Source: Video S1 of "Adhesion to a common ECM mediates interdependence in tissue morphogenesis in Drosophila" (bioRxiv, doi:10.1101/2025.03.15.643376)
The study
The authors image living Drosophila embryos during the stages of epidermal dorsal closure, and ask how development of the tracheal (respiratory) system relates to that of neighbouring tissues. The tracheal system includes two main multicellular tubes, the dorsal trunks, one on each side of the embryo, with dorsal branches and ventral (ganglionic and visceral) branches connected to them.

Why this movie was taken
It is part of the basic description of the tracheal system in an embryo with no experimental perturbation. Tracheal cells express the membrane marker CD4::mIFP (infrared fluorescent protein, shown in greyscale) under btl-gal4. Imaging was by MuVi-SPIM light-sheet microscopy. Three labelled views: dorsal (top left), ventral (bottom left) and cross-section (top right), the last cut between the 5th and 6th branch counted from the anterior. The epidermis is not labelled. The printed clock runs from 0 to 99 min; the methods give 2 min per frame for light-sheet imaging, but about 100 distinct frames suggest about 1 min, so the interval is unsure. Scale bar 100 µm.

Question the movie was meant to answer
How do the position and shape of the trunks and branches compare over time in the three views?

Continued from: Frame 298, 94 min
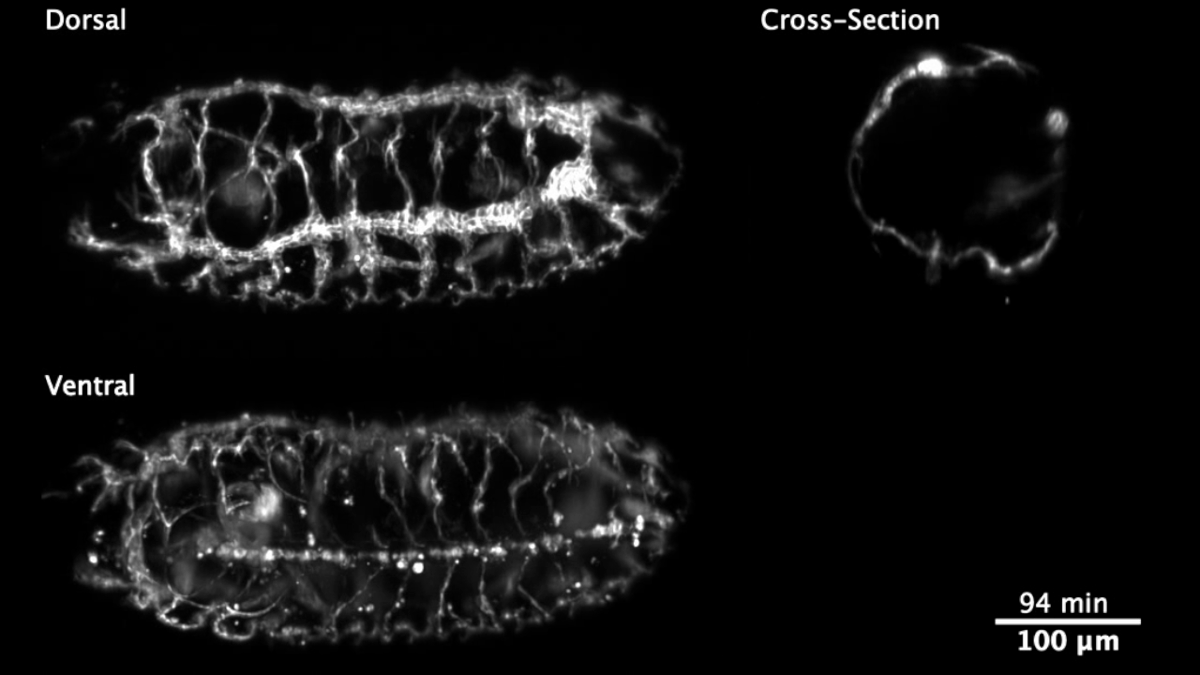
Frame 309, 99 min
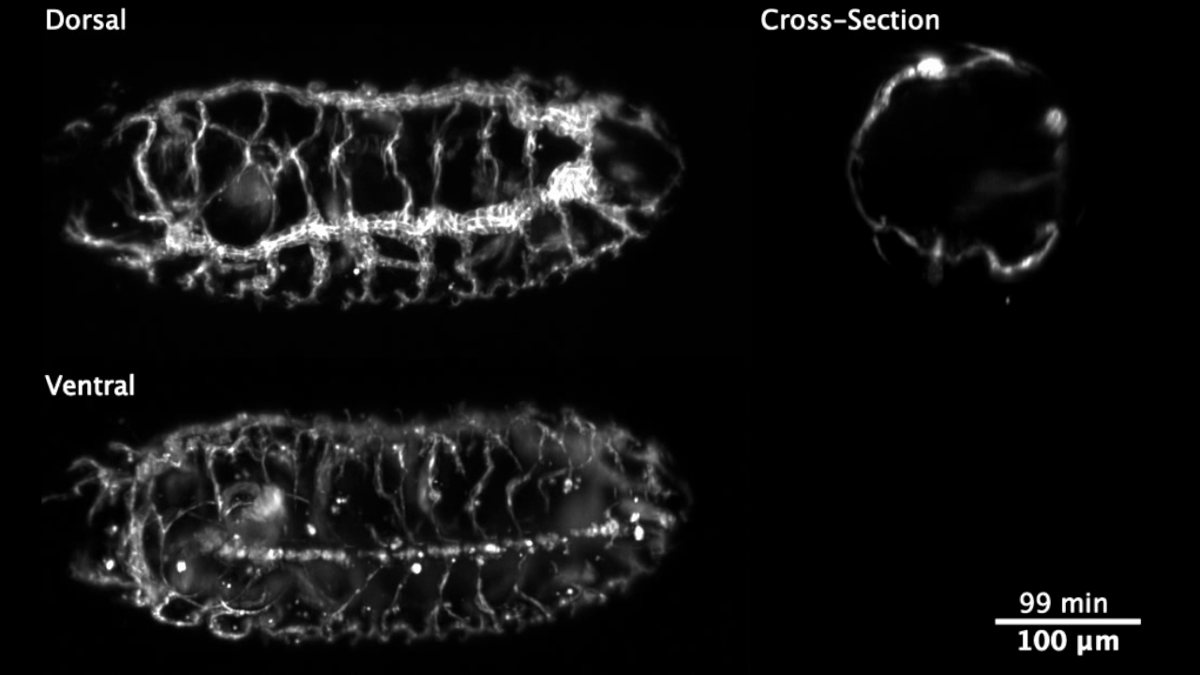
The dorsal network has nearly settled. Trunk convergence has stalled in the mid-body, and the bridges keep roughly the same length, while the headward slide continues at a few micrometres anteriorly and almost nothing posteriorly. Persistent sliding without convergence suggests that the axial pull is at least partly separable from dorsal movement; head involution remains a plausible source. The rounded window behind the foremost bridges persists with its oblique strand, so it is probably a stretched, tethered part of the network rather than rapid outgrowth.

Ganglionic branches show no clear new extension. Small bright bodies near the nerve cord change position independently of them, and are perhaps macrophages carrying labelled debris. The cross-section barely changes and keeps its isolated trunk profile.

Over the whole movie, trunks converged while branches spread dorsally and ventrally, with dorsal bridging the clearest late outcome. Coupling to the epidermis fits this pattern, but unlabelled epidermis leaves open which tissue drives which.

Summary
The trachea is an epithelial tube network. Tip cells lead its branches while the trunks are displaced along the body wall. At 0 min the trunks bowed around the flanks, with short dorsal branches and incomplete ventral ones. Within the first 10 min the mid-body trunks were already converging and carrying their branches dorsally, while dorsal tips advanced beyond their bases; ganglionic branches grew the opposite way, nearing the midline strip by about 36 min. Around 50–60 min pairs met, in the anterior mid-body and at the rearmost pair; most spanned trunk to trunk by 71 min, and a posterior pair between bridged neighbours closed last. This order matches epidermal zipping from both ends in other work (PMC3620322). The trunks kept converging until about 82 min, shortening these bridges, then nearly stalled. Meanwhile anterior branches slid headward while the posterior trunk ends stayed nearly in place, stretching the network axially. Closing epidermis probably helps bring the sides together, and head involution may supply the axial pull, but neither tissue is labelled. Apposition was visible; lumen connection was not.

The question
The movie answers this partly. Dorsally, the trunks straighten and their projected mid-body separation falls from roughly 135 to 85 µm (0, 23, 60, 82 min). The clearer trunk appears to move much further, but part of that is viewing angle: in cross-section both trunk profiles rise about 20 µm, and the angle between them falls from roughly 140° to 80–90° (0, 99 min). Separate dorsal branches become bridges (60, 82 min). Ventrally, ganglionic branches lengthen medially early (0, 23 min), then mainly slant and bend (82, 99 min). In cross-section, two lateral arcs become a near-ring (0, 82 min). Dorsal convergence is clear across two views. Ventral growth is less certain in section, because branches slide through the fixed plane. The cause remains unresolved here; in a companion embryo of this study overexpressing Dad, without visible dorsal branches, the trunk still moved dorsally, so pulling by dorsal branches is probably not required.

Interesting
1. The headward slide is graded: anterior branches travel tens of micrometres while the caudal ends move a few micrometres headward and then back, and it outlasts dorsal convergence. A diffuse deep body in the head moves the other way, about 25 µm tailward from 60 to 99 min, and the ventral midline strip shortens by roughly a fifth, probably nerve-cord condensation. The trunks may be stretched by head involution. I am confident of the slide, less so of its source. Label the epidermis, then block involution or cut a trunk and measure recoil.

2. Behind the foremost bridges, a junction lags its moving neighbours; its strands form a small lasting loop, and a rounded window opens beside it between the second and third bridges (82, 99 min). Tethered cells may be stretched as the deep body slides beneath them; terminal-cell outgrowth remains possible. Moderate confidence. Track single labelled cells and ablate strands.

3. The trunks broaden early: the clearer one goes from about 12 to 16 µm by 23–36 min and the opposite one from about 10 to 13–14 µm by 60 min, with no further widening later. This could be tube dilation, which follows luminal chitin secretion in other work, or cells shortening or crowding along the axis. Confidence is low, because trunks turning toward the dorsal view would also look broader. Image a lumen marker with cell outlines, and repeat in chitin-synthase mutants.

